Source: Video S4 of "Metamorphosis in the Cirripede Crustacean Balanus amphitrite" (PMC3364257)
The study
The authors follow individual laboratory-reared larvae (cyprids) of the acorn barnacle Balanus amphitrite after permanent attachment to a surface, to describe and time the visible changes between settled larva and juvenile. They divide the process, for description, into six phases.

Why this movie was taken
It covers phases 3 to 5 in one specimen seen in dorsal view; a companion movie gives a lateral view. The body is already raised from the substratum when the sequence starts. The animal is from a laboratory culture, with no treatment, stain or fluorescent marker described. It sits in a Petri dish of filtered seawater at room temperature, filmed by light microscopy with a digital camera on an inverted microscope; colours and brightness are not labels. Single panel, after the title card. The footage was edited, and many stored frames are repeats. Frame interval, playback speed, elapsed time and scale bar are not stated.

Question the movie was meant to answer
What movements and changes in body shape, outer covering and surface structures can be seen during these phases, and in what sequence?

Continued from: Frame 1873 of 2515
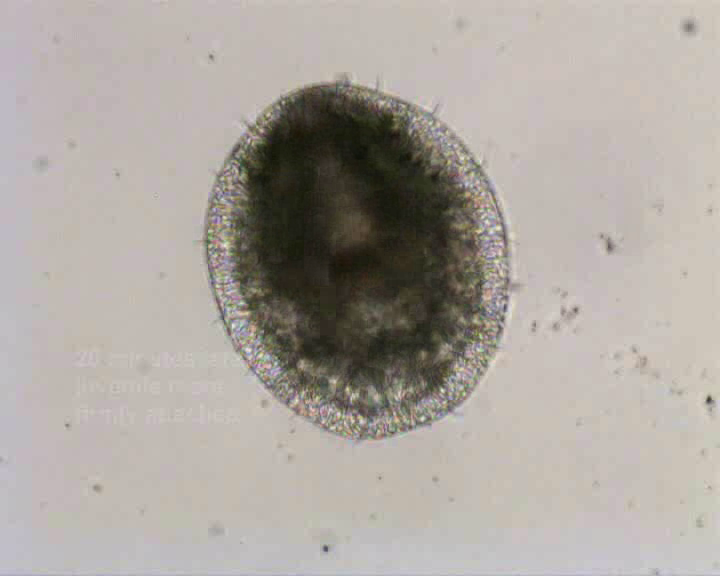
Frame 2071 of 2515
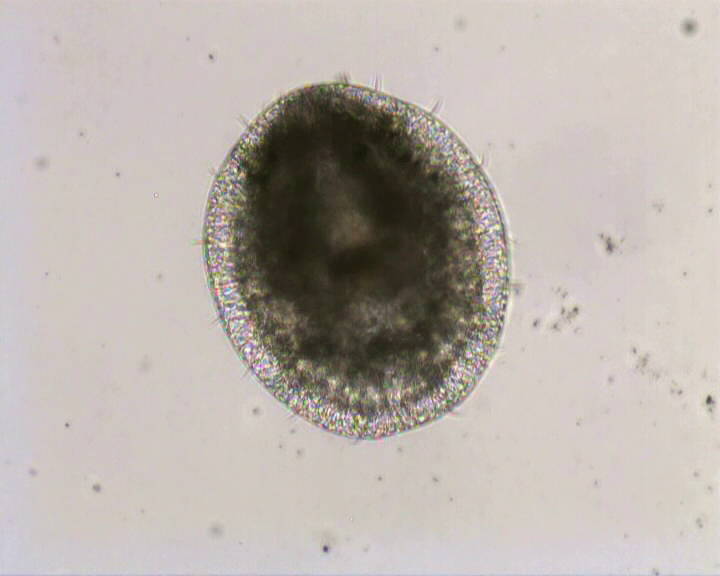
The early juvenile has shifted its movement from outside to inside: the body wall now holds still while something moves repeatedly within it. The authors' captions confirm that it is more firmly attached, that pivot movements have almost ceased and that cirral beating continues inside. The outline and setae keep their place against the nearby particles, as expected if the spread base now resists the muscle pulls that used to rock the body.

Within the dense tissue, the pale central patch lengthens into a bright streak along the long axis, then shortens and dims, and does this at least ten times while the rim stays put. Tilt is therefore an unlikely cause, and so many returns make a beating movement far more likely than a chance flicker. Probably the thorax and cirri, the former swimming limbs remodelled for feeding, shift inside the mantle cavity and let more light through, though moving body fluid or gut could contribute. Individual cirri are not resolved, and without a frame interval no beat rate can be given.

The pale patch is thus better read as a window over moving tissue than as fixed thin tissue. In the authors' companion dorsal movie, pale patches lie along the slit of the mantle aperture where cirri beat, so the streak probably lies beneath the aperture. Beating before any visible feeding may ventilate the mantle cavity.

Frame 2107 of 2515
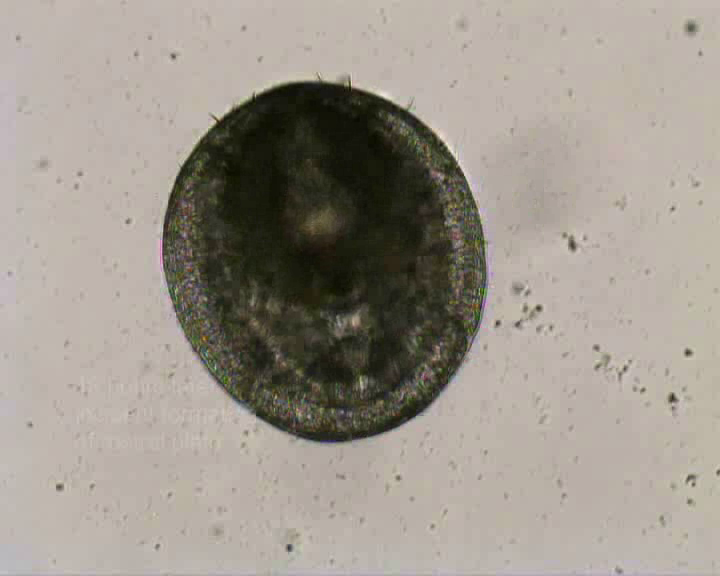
The early juvenile is probably moving from securing its base to marking out its shell wall. Before the cut, the pale internal streak brightens and lengthens once more while the body margin holds still, continuing the repeated beating of cirri and thorax, though no limb is resolved.

After the cut, the animal is about 6% wider but hardly longer. Nearby particles keep their spacing, so this is not magnification. One flank has moved outward relative to them while the other has stayed in place, which fits uneven spreading of a still-soft basal margin, although a slight tilt could contribute.

A caption just fading in appears to announce formation of a rostral plate, one of the plates of the outer wall; its time is not yet legible. Oblique pale lines now cross the tissue inside the rim opposite the streak, perhaps early plate boundaries. In other barnacles the mantle epidermis secretes these plates, and mineral comes later. Focus and lighting have changed, however, so the darker rim is no evidence of calcification.

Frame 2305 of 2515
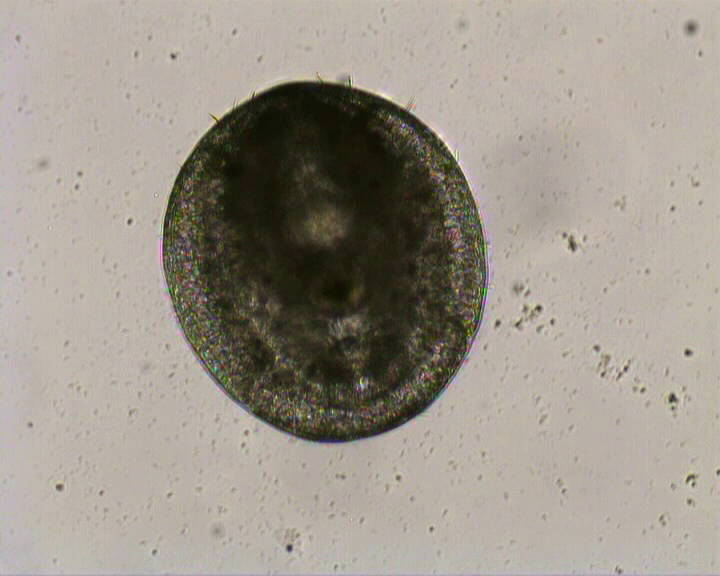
The early juvenile is starting its outer shell, beginning with the rostral plate. The caption, now clear, names that plate and dates the stage "18 hours later", probably counted from the firmer attachment, so the uneven widening took most of a day. Wall building is thus much slower than the half-hour steps of the moult.

The labelled arc follows the margin outside the oblique pale lines, and near one end a small notch with a dark line cuts into the rim. That notch fits a plate edge better than the lines do. Mantle epidermis is probably laying down cuticle here as a template for later mineral, but calcification cannot be judged. The label also orients the animal: in acorn barnacles the rostrum lies opposite the carina, so the pale streak runs toward the carinal end.

The margin and setae hold still while the streak and a bright spot near the rostrum fade and return several times, consistent with cirri or thorax still beating inside a fixed wall. No visible plate growth occurs within this shot.

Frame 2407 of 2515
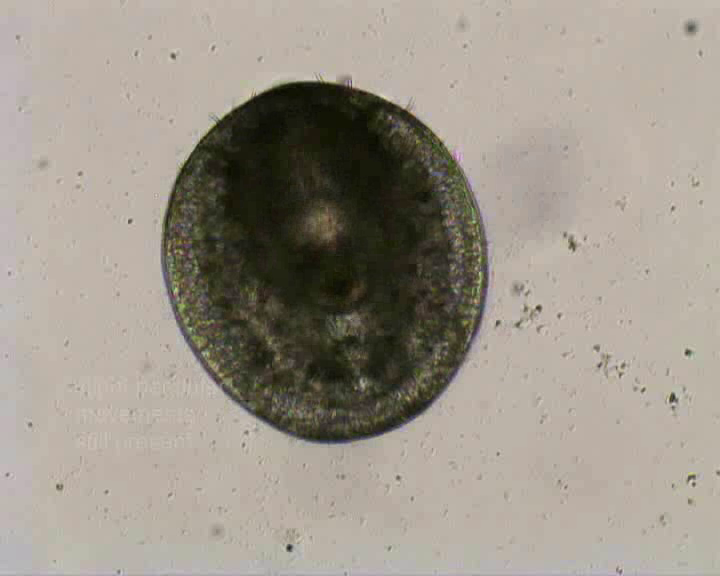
The early juvenile keeps beating its soft body along its long axis inside a nearly still wall. In a more magnified view, a pigmented body on the rostral side of the pale window moves toward the carinal end and broadens, then drops back, through at least four such cycles in a row. The window shifts in step with it, and the pale streak beyond it lengthens and brightens each time both move rostrally, while nearby particles stay put and the flank margin barely moves. This shared, regular slide favours rhythmic muscle pulls on the whole thorax over a mere change in light through the tissue. Moving cirri are probably part of it, though none is resolved. The pigmented body may be the retained nauplius eye, or gut contents.

Back in the wider view, the outline is essentially unchanged, so no plate growth shows. A caption just fading in appears to say that pendular movements are still present. If so, "fixed wall" was too strong: the attached animal can still rock slightly, probably because base and wall remain flexible, but no clear swing has appeared yet.

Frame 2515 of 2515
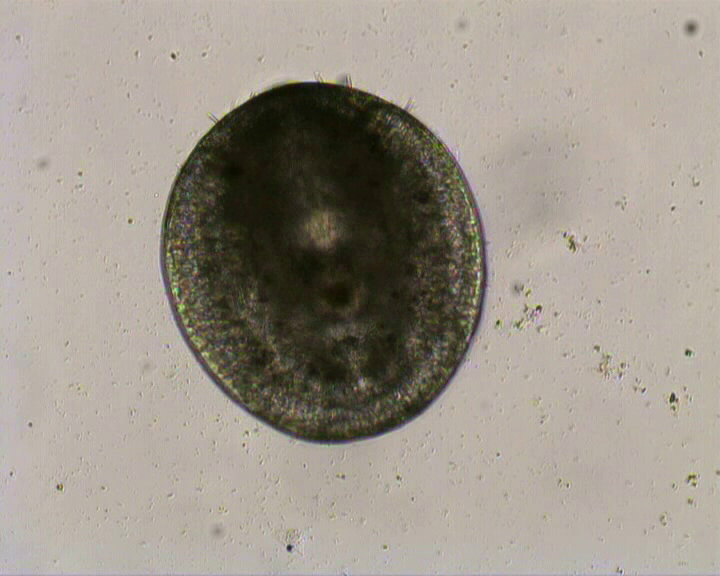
The early juvenile still rocks slightly on its attachment, now with much of the motion in its soft body. Its margin shifts sideways by no more than about 2% of body width, stays there through several internal beats and then returns, while nearby particles hold still. This is the swing I had not yet seen, and the caption, "slight pendular movements still present", agrees.

The pale window moves the same way but four to five times as far as the rim. It goes on dimming and drawing out into a streak toward the carinal end as the pigmented body dips rostrally, both while displaced and after the return, and both come back almost to their starting places. Tilt could exaggerate the sideways shift, but it does not easily explain the repeated streak, so the thorax is probably being pulled within the mantle cavity, its muscles also tugging a still-flexible wall and base. Cirri remain unresolved, and the pigmented body's identity stays open.

No net change in outline is visible, and the small notch near the plate's end is no longer distinct, perhaps only because focus has changed. The movie therefore ends with the cuticle shed, attachment broadened and wall building begun, but without a completed shell or visible feeding.

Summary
A settled barnacle cyprid rebuilds itself in place. Its epidermis forms a new integument beneath the larval carapace, muscle and probably fluid pressure work the body free, and the freed juvenile then secures its base and starts its wall. In phase 3 (frames 187–751) the animal swung by up to about 20° about its fixed front end; clear slits lined its rear flanks, a small front pocket opened and shut with posture, then a wide pocket opened at the front. By the phase 4 footage, captioned 30 minutes later (frames 889–1357), the attached basal half was bare. Rolling swung the remaining carapace cap around and showed its ventral slit. Final escape was not filmed. In phase 5, another 30 minutes later, the carapace was gone and the juvenile tilted first one way and then the other on a central attachment. Twenty minutes on, a broad translucent margin surrounded it and rocking had nearly stopped, while internal tissue kept beating. At 18 hours the outline was about 6% wider and the authors labelled a rostral plate; slight rocking continued to frame 2515. The captions do not define their starting points.

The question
The movie answers this partly. It shows the sequence well: swinging with rear separation of the coverings and a front pocket that opens and shuts (187–595), wide front separation (751), partial shedding from the attached end upward (889–1177), rolling that exposes the ventral slit (1213–1357), a carapace-free juvenile rocking both ways with marginal setae (1765), a broader margin and reduced rocking (1873–2071), then a labelled rostral plate (2305) and slight residual rocking (2515). Shape changes from tapered to broadly oval. It does not show the first emergence or final escape, which fell in cuts. Tilt, focus and dense tissue confuse contraction, firmness and plate detail; cirri are unresolved and the captions give only coarse timing.

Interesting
1. A pale window and pigmented body move back and forth again and again while the margin barely moves: at least ten streak excursions by frame 2071 and four regular cycles in the magnified view (2407). Thorax and cirri are probably beating before feeding, perhaps ventilating the mantle cavity or exercising new muscle. I am confident of repeated internal movement, unsure of its purpose. High-speed imaging with dye or particles at the aperture would test flow.

2. Widening after firmer attachment appears uneven, with one flank moving outward against nearby particles (2107). The basal margin may spread locally. I have low to moderate confidence, since tilt could contribute. Time-lapse of marked margins with side views, in several animals, would test it.

3. Branched cuticle and a dark body lie beside the animal from the start of phase 4, are hidden and shown by its rolling, and are absent from view in the early juvenile (889–1765). The authors label matching pieces antennular cuticle and compound eyes in the companion lateral movie, so the animal is probably casting its larval eyes with its antennule cuticle. What becomes of them here was not filmed. Continuous filming through the final escape, or labelling eye tissue beforehand, would show when they leave.

